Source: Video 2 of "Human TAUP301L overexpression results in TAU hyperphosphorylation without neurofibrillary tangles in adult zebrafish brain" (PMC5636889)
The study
The authors made cre/lox zebrafish that express human TAU-P301L after tamoxifen treatment (16 to 48 h post fertilization), and examine its effects in larvae and adult brain.

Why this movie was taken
It is the escape response assay on 4-day-old larvae: non-transgenic, sTg (TAU effector cassette only) and dTg (effector plus cre driver), with the her4.1 (neural stem/progenitor) or nbt (neuronal) driver. The tail is touched under an Olympus MVX10 stereo microscope. The filter is changed from bright field to DsRed and then GFP. DsRed marks the unrecombined effector cassette; GFP marks recombined cells, which also make TAU. The drivers also carry mCherry. Escape was recorded in the GFP channel to locate dTg fish. Order of groups, frame interval and scale are not given.

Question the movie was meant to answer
How do 4-day-old larvae of each genotype respond to a touch on the tail?

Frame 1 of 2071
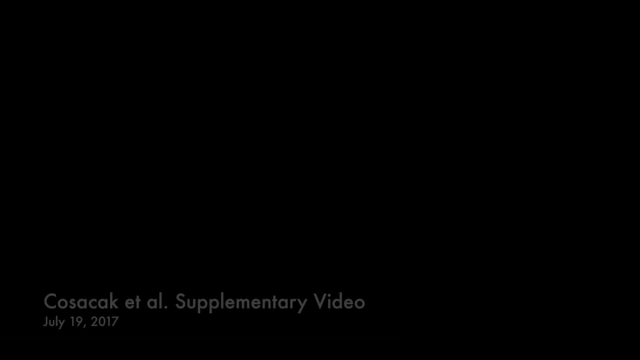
The system is the touch-escape circuit of a 4-day-old zebrafish larva. From other work, a touch on the tail excites somatosensory neurons (Rohon-Beard cells, with dorsal root ganglion neurons gradually taking over), whose axons carry the signal along the spinal cord to the hindbrain. There the Mauthner cell and related reticulospinal neurons fire, and their axons drive motor neurons on one side of the trunk while crossed inhibition silences the other. The muscle bends the body sharply within milliseconds, then spinal circuits alternate left and right to swim the larva away.

The experiment asks whether human TAU-P301L disturbs this chain. TAU binds axonal microtubules; the P301L mutation weakens that binding and favours aggregation, so axonal transport, synapses or neuron survival could suffer. Tamoxifen-activated Cre switches cells from DsRed to GFP plus TAU, either in her4.1 progenitors, whose descendants inherit the switch, or in neurons directly through nbt. Non-transgenic and sTg siblings supply the baseline. A touch tests the whole pathway at once, so a weak response would not say which link failed, and a normal one could hide mild damage.

No larva is visible yet, only the title card, so neither marker expression nor behaviour can be judged.

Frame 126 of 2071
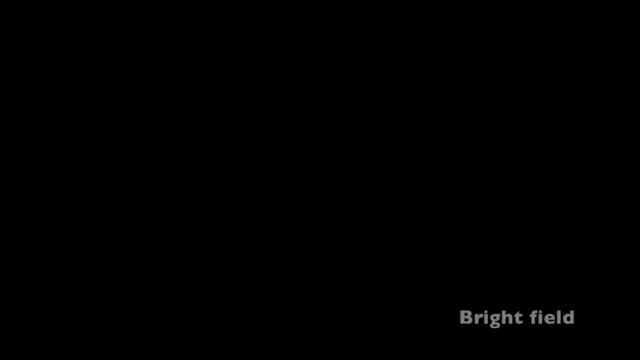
The first larvae come from the her4.1 cross, as the card now states, so TAU should begin in neural progenitors. CreERT2 made there stays in the cytoplasm until tamoxifen lets it into the nucleus, where it cuts out the DsRed cassette. The ubi promoter then drives GFP and TAU from one transcript, and the t2a sequence releases them as separate proteins. GFP therefore marks cells making TAU, but not where TAU sits or whether it aggregates.

From other work, Mauthner and Rohon-Beard cells are born before 16 h, so recombination in progenitors probably spares much of the core escape circuit and loads radial glia and later-born neurons instead. A normal escape here would be weak evidence that TAU is harmless to those early neurons.

No larva is visible yet; the bright-field label announces a view that will show bodies but cannot separate genotypes.

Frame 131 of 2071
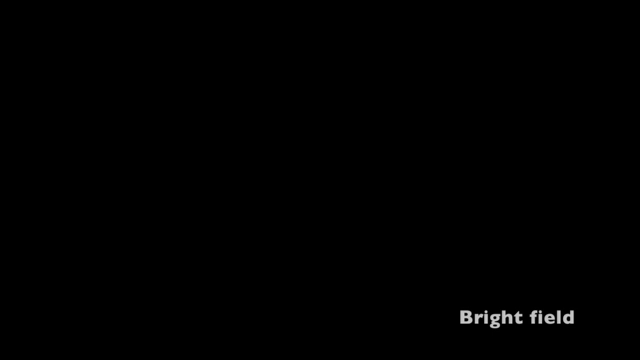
The larvae have not yet come into view. Only the bright-field label has strengthened over an empty field, so these frames say nothing about the escape circuit, the state of recombination or the effect of TAU. The darkness is part of the title sequence and should not be read as missing DsRed or GFP, or as larvae failing to respond.

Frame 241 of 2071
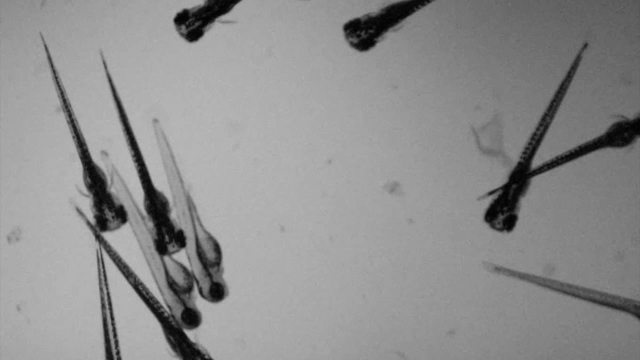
The larvae are at rest, their escape circuits intact or not but untested: every visible body keeps its position and straight posture, with no tail bend or swim bout evident and no touch probe in view. From other work, larvae of this age rest between brief bouts, so this stillness is no sign of paralysis.

The larvae differ in pigment. Most carry dark melanophores over head, yolk and trunk, while a few have pale bodies. The two pale larvae whose heads are visible keep a dark eye, so their retinal pigment epithelium makes melanin. That argues against a general block of melanin synthesis and suggests missing melanophores, probably a *mitfa* (nacre)-type background, though pigment alone does not reveal TAU genotype.

Those two pale larvae lie on their sides, while several pigmented ones rest belly-down with both eyes visible. Side-lying could reflect an uninflated swim bladder, immature balance or poor health, so it cannot yet be assigned to TAU.

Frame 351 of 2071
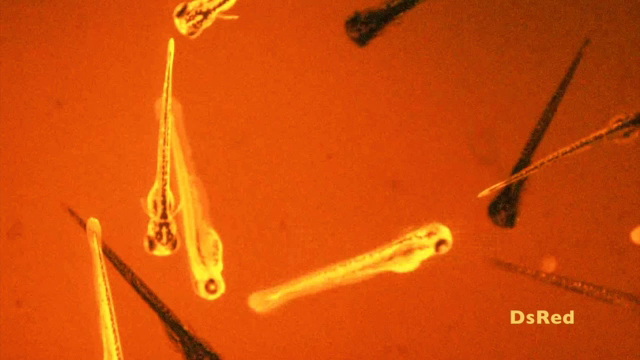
The larvae now separate by whether they carry the unrecombined effector cassette. DsRed lights about six bodies, while the pigmented larva that another's tail crosses and at least three others stay dark. In the glowing larvae it reaches the head, trunk, yolk region and tail fin fold, as expected from the ubi promoter. The driver's mCherry may add to this, but her4.1 should confine it mostly to neural tissue. DsRed-positive fish may be sTg or dTg, since tissues outside the her4.1 lineage keep the cassette, whereas dark ones are probably non-transgenic. DsRed marks both pale and pigmented larvae, so pigment does not predict the transgene. The earlier dark silhouettes were transmitted light, not missing DsRed.

Before this, just after the filter change, two larvae left the resting cluster together. The pigmented one swam to open space, stopped with both eyes in view and then lay tilted onto its side; a pale one left the view. Their pigmented neighbour swept its tail and swung to a new heading, while the second pale larva stayed. One start probably jostled the others, though the light change could have startled them. The swimmer proved DsRed-positive, so it can activate its trunk muscles, but no probe was visible and this does not test TAU.

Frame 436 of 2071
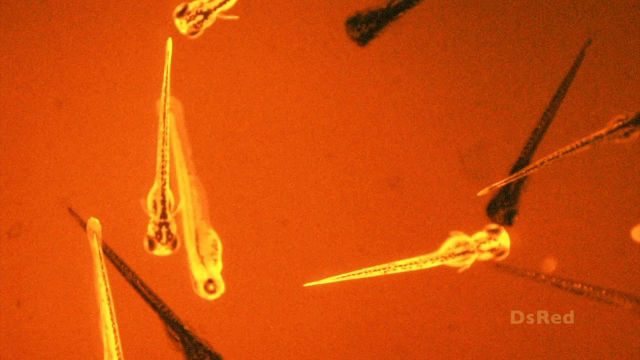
The free-swimming DsRed-positive larva rights itself and makes another bout, so its balance and spinal swimming circuits work well enough for both. It starts on its side with one eye showing, moves headfirst toward a DsRed-negative neighbour, and is then seen from above with both eyes visible. Its tail sweeps a fan to both sides while the head hardly advances, which fits left-right alternation of trunk muscle driven by spinal circuits. The beating then ends and the larva rests upright and straight, pectoral fins spread. In larvae generally, utricular otoliths and vestibulospinal pathways drive such righting, so side-lying in this fish was not a fixed loss of balance.

No probe is visible, so this is probably spontaneous swimming, not a scored escape. The neighbour next to its head stays still, though contact is uncertain. Without GFP, the swimmer could be sTg or dTg, so its competence says nothing yet about TAU.

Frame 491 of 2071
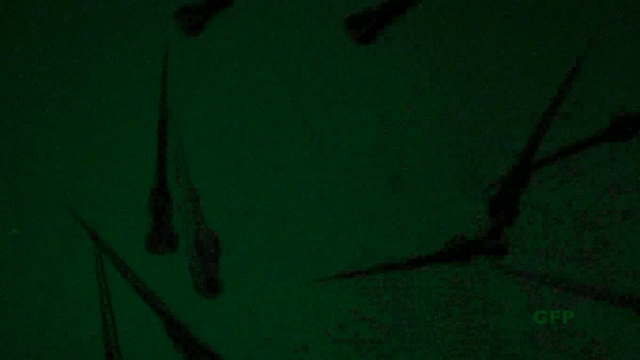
None of the larvae shows GFP above background yet, so recombination, and with it TAU production, cannot be assigned to any fish. Even the strongly DsRed-positive bodies, including the recent swimmer, are now only silhouettes. The view is still brightening after the filter change, so weak GFP could be hidden and this is not evidence that Cre failed.

In a her4.1 dTg fish, GFP should appear mainly in the brain and spinal cord, where progenitors and their descendants carry the switched cassette, while skin, muscle and yolk region keep DsRed. A dTg larva should therefore carry both markers in different tissues, and an sTg larva only DsRed.

The larvae stay at rest across the filter change: the swimmer still lies with its head beside its DsRed-negative neighbour, and the others hold their places. Their positions thus let each fish's DsRed status be carried into this channel. No touch is visible, so escape remains untested.

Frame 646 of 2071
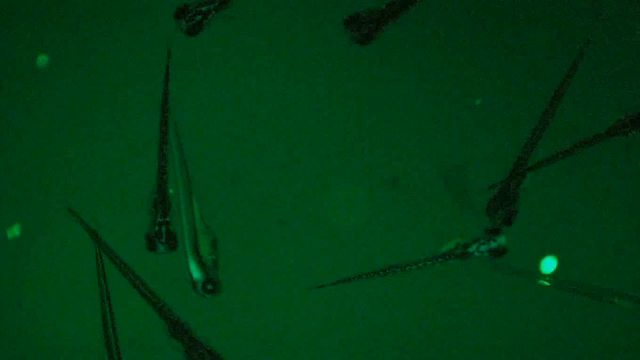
At least two larvae now show recombined cells, which makes them likely dTg fish making TAU in the nervous system. In the pale larva, GFP is strongest in the back of the head and continues as a thinner line along the dorsal trunk, matching hindbrain and spinal cord. The pigmented larva in the head-to-head pair shows patches over the brain and fainter spots along its trunk, while its partner stays dark. This pattern fits her4.1 progenitors passing the switched cassette to their descendants. The weaker glow at the belly is probably yolk or gut autofluorescence.

The signal appears as the view brightens and then holds steady, so it reveals existing expression, not new recombination. Melanophores probably break up and hide GFP, so faint head signal in other pigmented fish is ambiguous, and dark ones are not proven TAU-free.

All larvae stay at rest and no probe is visible, so their escape circuits remain untested.

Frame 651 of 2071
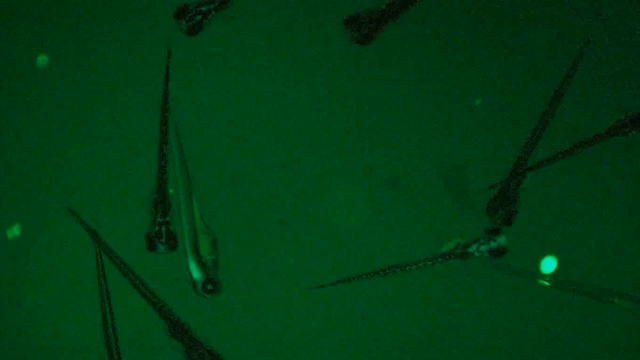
The larvae show no new action: this interval is so short that it holds essentially one captured image, so neither their stillness nor the unchanged GFP pattern can be counted as rest or as protein stability. No probe is visible, and the touch-escape circuit is still untested.

The GFP-positive larva of the head-to-head pair appears, by position, to be the earlier swimmer, since its partner is the DsRed-negative neighbour. If so, it carries both markers, as a her4.1 dTg fish should: DsRed where the cassette is intact, GFP over the brain where progenitors or their descendants have switched. Its earlier righting and tail beating would then show that any TAU made in those cells had not abolished balance or swimming. That tempers the earlier remark that its competence said nothing about TAU, but only for spontaneous movement. A touch response also needs skin sensory neurons and fast hindbrain relay, which this fish has not visibly been asked to use.

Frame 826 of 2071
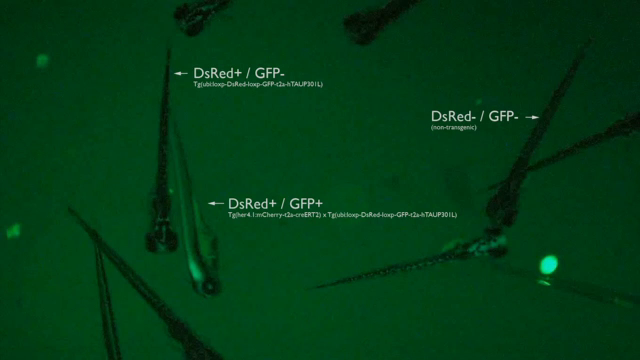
The larvae are now assigned, one fish per genotype, so the comparison is set; the picture is held still under the authors' labels, so it says nothing about whether they moved meanwhile. The pale larva with hindbrain and spinal GFP is dTg: Cre from her4.1 progenitors has cut the cassette there. Its pigmented neighbour is sTg, keeping an intact cassette that should make DsRed but no TAU. The partner in the head-to-head pair is non-transgenic, as its missing DsRed suggested.

The sTg fish has faint pale marks on its head, so these are probably pigment-cell reflection or autofluorescence, a useful background level. The unlabelled likely swimmer's brain patches are about 1.4 times as bright as those marks, which still favours recombination.

The sTg fish controls for the cassette, but not for Cre or mCherry. The named dTg also differs in pigment and lies on its side, so a poor escape by it alone could not be pinned on TAU. No touch has been delivered.

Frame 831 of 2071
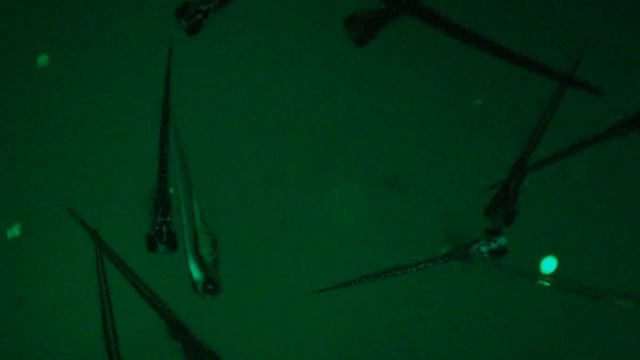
The larvae's escape circuits appear about to be tested for the first time. As the labels vanish, a long, dark, tapering shape is already in place, and its narrow end lies across the non-transgenic fish's tail. It is probably the touch probe, because its end looks blunter than a larval tail tip, though another larva's tail is not fully excluded. Its approach is not shown: the held image gives way directly to this dimmer view, so some time may have been cut.

The non-transgenic larva keeps the same straight posture, with no C-bend or displacement. This is not yet a failed response: overlap seen from above does not prove skin contact, so its somatosensory neurons may not have been stimulated. In other work, the Mauthner-driven bend starts within milliseconds of an effective touch.

The named sTg and dTg fish and the likely dTg swimmer lie where they were before the labels, and GFP in brain and trunk keeps its pattern.

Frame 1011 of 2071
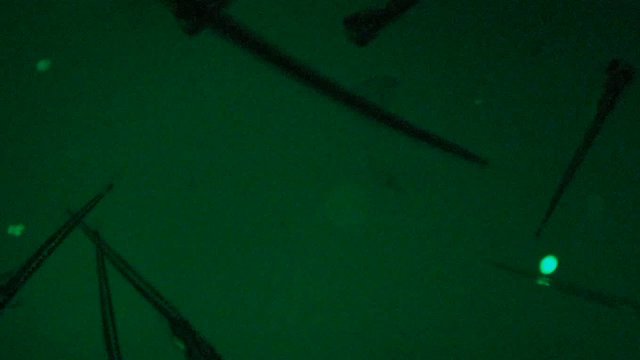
The escape circuit is now working in all three genotypes under test. The dark shape is confirmed as the probe, moving between fish. It first overlaps the non-transgenic tail without effect, lifts, and comes down again; that fish then leaves, together with the DsRed-positive larva whose tail crossed it, while the likely dTg swimmer beside them only sweeps its tail. The probe next crosses the sTg tail, lifts, and comes down lower, across where the adjacent sTg and named dTg larvae lay; both are gone in the same image. Finally it reaches the swimmer's trunk, and that fish leaves too. Most larvae farther away hold their places, so a general current is unlikely. Somatosensory input probably recruited Mauthner and related hindbrain neurons, then spinal swimming circuits, but the C-bend and latency fall between images.

The named dTg was probably touched, though its sTg neighbour's start could also have jostled it; either way it is not paralysed despite hindbrain and spinal GFP. TAU from the her4.1 lineage therefore has not abolished escape here, although slower or weaker responses remain possible. Two pigmented larvae swim in and settle near the edges, but cannot be matched confidently to the fish that left.

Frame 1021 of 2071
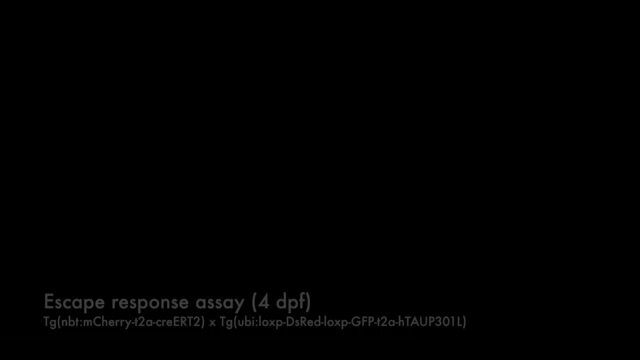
The test now moves from neural progenitors to neurons themselves: the her4.1 larvae rest unchanged in their last view, and the new card names the nbt driver crossed to the same effector. The nbt (neural beta-tubulin) promoter is known to switch on as neurons differentiate, so CreERT2 should be present in neurons already born when tamoxifen arrives. These could include Rohon-Beard, Mauthner and motor neurons, much of which the her4.1 driver probably missed. TAU-P301L could then load the touch-escape circuit directly, making a normal escape stronger evidence that these neurons tolerate it, provided they have recombined. The ubi promoter still drives TAU after recombination; nbt decides only which cells switch.

GFP in dTg fish should mark brain, spinal cord and perhaps sensory ganglia, with less in radial glia. No larva from this cross is visible yet, so its expression and escape remain unknown.

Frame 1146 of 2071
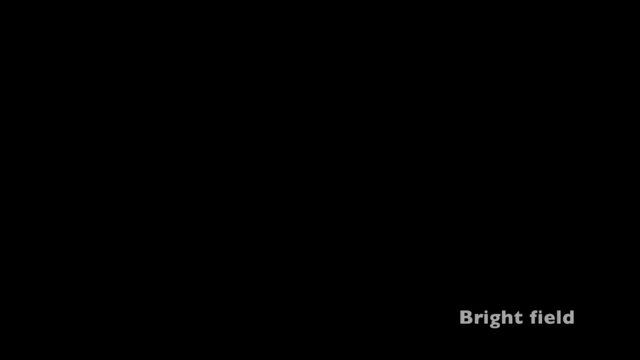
The nbt-cross larvae have not yet come into view: the cross card has given way to a bright-field label over an empty field, so nothing can be said about their posture, recombination or escape.

The coming view will still be informative before any marker is seen. If TAU-P301L in differentiated neurons badly harmed motor neurons or their axons, some larvae might lie curved, fail to hold themselves upright or never swim; in other zebrafish TAU models, neuronal expression has shortened motor axons and weakened touch escape. Straight, upright bodies would argue against gross damage but not against slower conduction or weaker synapses. Bright field cannot tell which larvae are dTg, so any odd posture must wait for DsRed and GFP before it is linked to TAU.

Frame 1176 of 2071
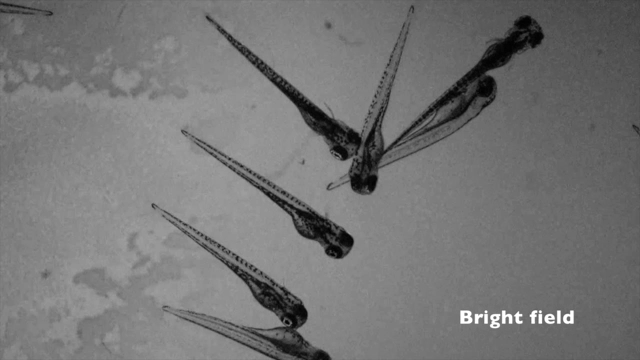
The nbt-cross larvae are at rest, and none shows the gross trunk deformity that severe neuronal or muscle damage could cause. About seven bodies lie mostly in view with essentially straight trunks, and none bends, swims or changes place. No probe is present, so escape is untested.

At least two larvae rest belly-down with both eyes visible, so they hold their balance; the others are tilted or on their sides, with the yolk bulging to one side. Since side-lying also occurred in the her4.1 group, and one of those fish later righted itself, it is not evidence of TAU toxicity. One larva looks paler in the trunk but keeps a dark eye, as before.

Several larvae overlap, one head lying across another's tail, without an escape. If they do touch, this need not mean lost sensation, because touch neurons generally respond best to sudden contact. Which fish have recombined remains unknown until DsRed and GFP are shown.

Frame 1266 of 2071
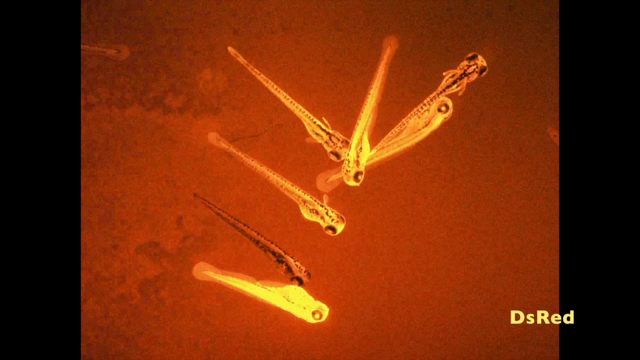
The nbt-cross larvae now separate by effector cassette. DsRed fills the bodies of six of the seven main larvae, including the fin fold in several, as expected from ubi-driven expression outside neurons. One pigmented larva stays dark even at the fin, so it is probably non-transgenic for the effector and a candidate baseline fish.

DsRed does not identify the TAU makers: nbt-directed recombination should remove the cassette only in neurons, leaving skin, muscle and fin lit in sTg and dTg alike, and driver mCherry may overlap. The brightest fish, next to the dark one, lies on its side and shows a pale flank, so its melanophores, which form thin rows along the trunk and spots on the yolk, may simply hide less light; cassette dosage is another possibility.

Allowing for the change in magnification, the larvae keep their places and straight trunks, with no bout and no probe. The larva at the centre of the cluster now shows one clear eye, so it may have rolled slightly. Escape remains untested.

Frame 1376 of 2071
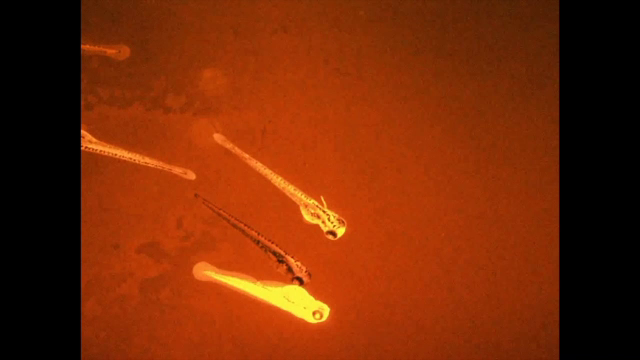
The four overlapping larvae leave almost together, showing that their swimming circuits can drive rapid displacement. Before this, the DsRed-positive larva beside the DsRed-negative fish sweeps its tail with little advance of the head, then settles. The central larva of the cluster shifts slightly, and soon the whole cluster is gone. A DsRed-positive larva, probably one of the four, now lies partly in view on the far side, its tail still beating on arrival. As that tail comes close to the remaining swimmer's, the swimmer's trunk curves briefly, then straightens.

One fish's start probably jostled the others, setting off contact-evoked escapes. A dish-wide vibration is less likely, because the DsRed-negative and brightest pale larvae hold still, though fish differ in responsiveness. A hidden cut cannot be fully excluded.

No probe is visible, so this is not the scored test. All four leavers carried DsRed and could be sTg or dTg; until GFP is shown, their vigour says nothing about neuronal TAU.

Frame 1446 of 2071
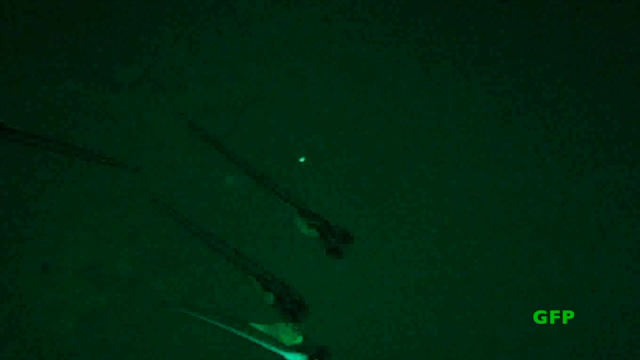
The neurons of the pale larva, the brightest in DsRed, have recombined, making it a likely nbt dTg fish. GFP runs as a narrow line along the back, opposite the yolk, and broadens behind the head, matching spinal cord and hindbrain. TAU should therefore be made in the tissue that carries touch signals and drives swimming, though this view cannot show whether Mauthner, sensory or motor neurons switched. The front of the head looks dark but is partly cut off. Skin, muscle and fin show no clear GFP despite strong DsRed, as expected if nbt restricts recombination to neurons.

The yolk or gut glow is weaker and also occurs in the DsRed-negative larva, so it is probably autofluorescence. The earlier tail-beater shows no neural GFP, so it is probably sTg, though melanophores could hide a weak signal. The cluster's leavers remain mostly unassigned.

The three main larvae keep their places, and no touch is evident.

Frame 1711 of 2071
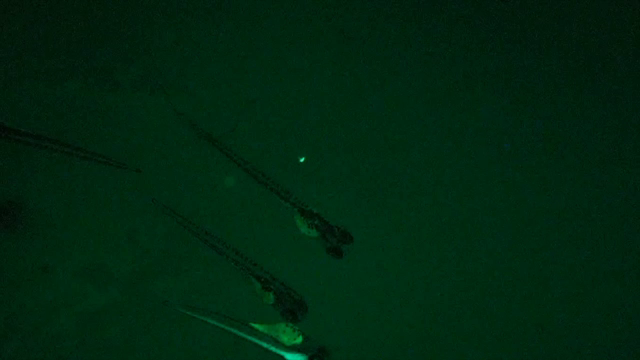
The nbt-cross larvae are now assigned, with their touch circuits still untested: the authors' labels settle who will be compared. The pale-flanked larva with GFP along hindbrain and spinal cord is dTg, so its neurons should be making TAU. The DsRed-negative fish beside it is non-transgenic, and the earlier tail-beater is sTg, as its lack of neural GFP suggested. The sTg fish's spontaneous beating therefore shows swimming with the cassette intact, not tolerance of TAU.

The non-transgenic larva's yolk glow confirms that belly signal alone does not report recombination. The dTg's stronger belly glow may simply be less masked by pigment.

All three keep their posture and GFP pattern before and after the labels, but the image is held still while labelled, so this is no evidence of prolonged rest. No probe is visible; a dark, out-of-focus body is just entering at the edge of the field. As in the her4.1 group, the dTg lies on its side with a pale flank toward the viewer. Unlike that fish, this one has melanophores along its trunk and yolk, so posture, as well as pigment, may decide how clearly neural GFP shows.

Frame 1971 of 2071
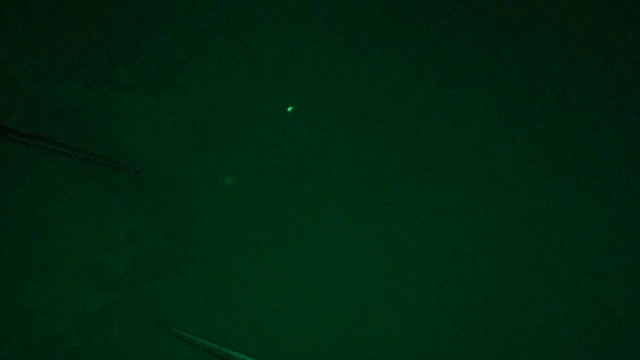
The three nbt-cross larvae are disturbed by another larva before any probe arrives. The dark, out-of-focus body from the edge has a broad head and a thin trailing tail: it swims in headfirst, rests over the non-transgenic fish, then darts on past the dTg's head. The sTg tail sweeps, the non-transgenic tail blurs, and both fish are soon gone. Their departure is therefore probably contact- or flow-evoked swimming, not the scored test. The dTg tail also shifts; its spinal GFP line is hidden and then returns at a slightly different angle, fitting a brief roll or small bout, although a suspended particle jumps too, so displaced water may have helped push it. It stays while its neighbours leave.

As they vanish, a pigmented tail with belly glow but no visible neural GFP appears on the far side, probably one of them. The probe now comes into view for the first time in this group, crosses that larva's trunk, and the larva leaves, fitting touch-evoked escape, though its genotype is uncertain. The dTg has not yet been probed and its head is out of view, so its staying is not a TAU-induced failure to escape. The larva at the edge also stays put, so disturbed fish need not respond.

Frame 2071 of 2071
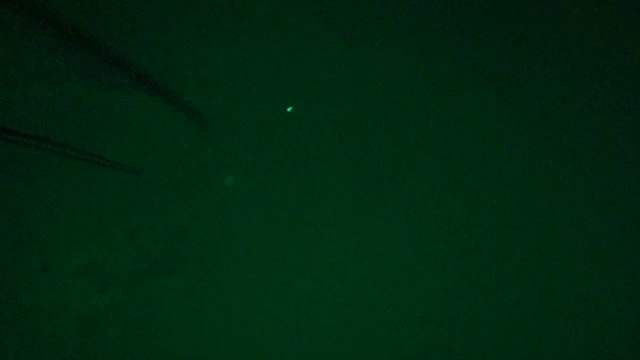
The dTg larva, whose neurons have recombined, now leaves when its own tail is probed, so its touch-escape circuit probably works from skin to muscle. The probe first hovers beside the tail, then covers its tip and lifts; the tail, with its spinal GFP line, lies unchanged. The probe comes down over it a second time, and as it lifts again the tail is gone. The lack of response to the first pass need not be slow conduction or lost sensation, since overlap from above does not show when skin was pressed; the non-transgenic her4.1 fish likewise stayed through a first overlap and left only after a second. The suspended particle and the larva at the edge hold still, arguing against a water surge carrying the fish off.

The dTg's earlier near-stillness is therefore better read as lack of effective touch than as failure to escape. As with her4.1, nbt-driven TAU-P301L has not visibly abolished escape at 4 days. One fish, with its C-bend and latency unresolved and the recombined neurons unidentified, cannot exclude milder or later damage. The probe ends near the remaining tail, which has not responded.

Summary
In zebrafish larvae, touch-sensitive neurons in the trunk and tail signal to hindbrain Mauthner and related cells. These trigger a fast bend, and spinal circuits then drive alternating swimming (known from other work). In the her4.1 cross, larvae rested (frame 241), then two left the cluster without a probe; the DsRed-positive one that stayed in view later righted itself and beat its tail (by frame 436). The named dTg carried GFP in hindbrain and spinal cord (frame 646), so TAU should be made there. The probe lay across the non-transgenic tail at frame 831. By frame 1011 the non-transgenic fish and the larva crossing it, the sTg and named dTg together, and the likely dTg swimmer had all left, each after the probe came down on or beside them.

In the nbt cross, DsRed marked six of seven main larvae (frame 1266), and four overlapping fish left together without a visible probe (by frame 1376). The dTg showed GFP along the spinal cord and hindbrain (frame 1446). Between frames 1711 and 1809 another larva swam in and lay over the non-transgenic fish; that fish and the sTg then left without being probed. A pigmented larva, probably one of them, was probed and left (by frame 1917). The dTg left by frame 2053, after a second probing of its tail. Frame interval is unknown, so these are not clock times, and both labelled passages are held images.

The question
The movie answers partly. Neither her4.1- nor nbt-driven TAU-P301L visibly abolished escape at 4 days. The her4.1 evidence lies in frames 831–1011: the likely dTg swimmer left after the probe reached its trunk, and the named dTg vanished with its sTg neighbour as the probe came down across both. The nbt evidence lies in frames 1869–2071, where the dTg's own departure is the clearest case. The named nbt baseline fish were not seen to be probed before they left, so the nbt comparison rests on one larva of uncertain genotype. Few fish, unresolved contact, and no measurable bend or latency leave slower or weaker responses possible; other fish with neuronal TAU-P301L do show reduced touch escape (PMC5855975). Normal escape also would not exclude later degeneration.

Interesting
Larvae repeatedly set off their neighbours. Fish left a cluster together in both crosses without a probe (frames 253–265 and 1309–1317), and a larva swimming in preceded the departure of the nbt non-transgenic and sTg fish (frames 1711–1809). Touch or local water flow may be the cue. I am moderately confident, as hidden cuts are possible. High-speed filming of pairs, with and without lateral-line ablation, would test this.

Some larvae stayed through a first overlap with the probe and left only after a second: the her4.1 non-transgenic fish (frames 833–885) and the nbt dTg (frames 2017–2053). Since a baseline fish did this too, it probably reflects ineffective contact rather than TAU. A force-sensing probe seen from the side would tell.

The named dTg in both crosses lay on its side with a pale flank. The her4.1 one lacked visible melanophores but had a dark eye, suggesting a *mitfa*-type background; the nbt one kept trunk and yolk melanophores. The likely her4.1 dTg swimmer, pigmented and seen from above, showed only patchy brain GFP (frames 646–831), which could mean mosaic recombination or masking by melanophores. I am unsure. Preventing pigment formation, with TAU immunostaining, would separate these and show whether escape neurons make TAU.

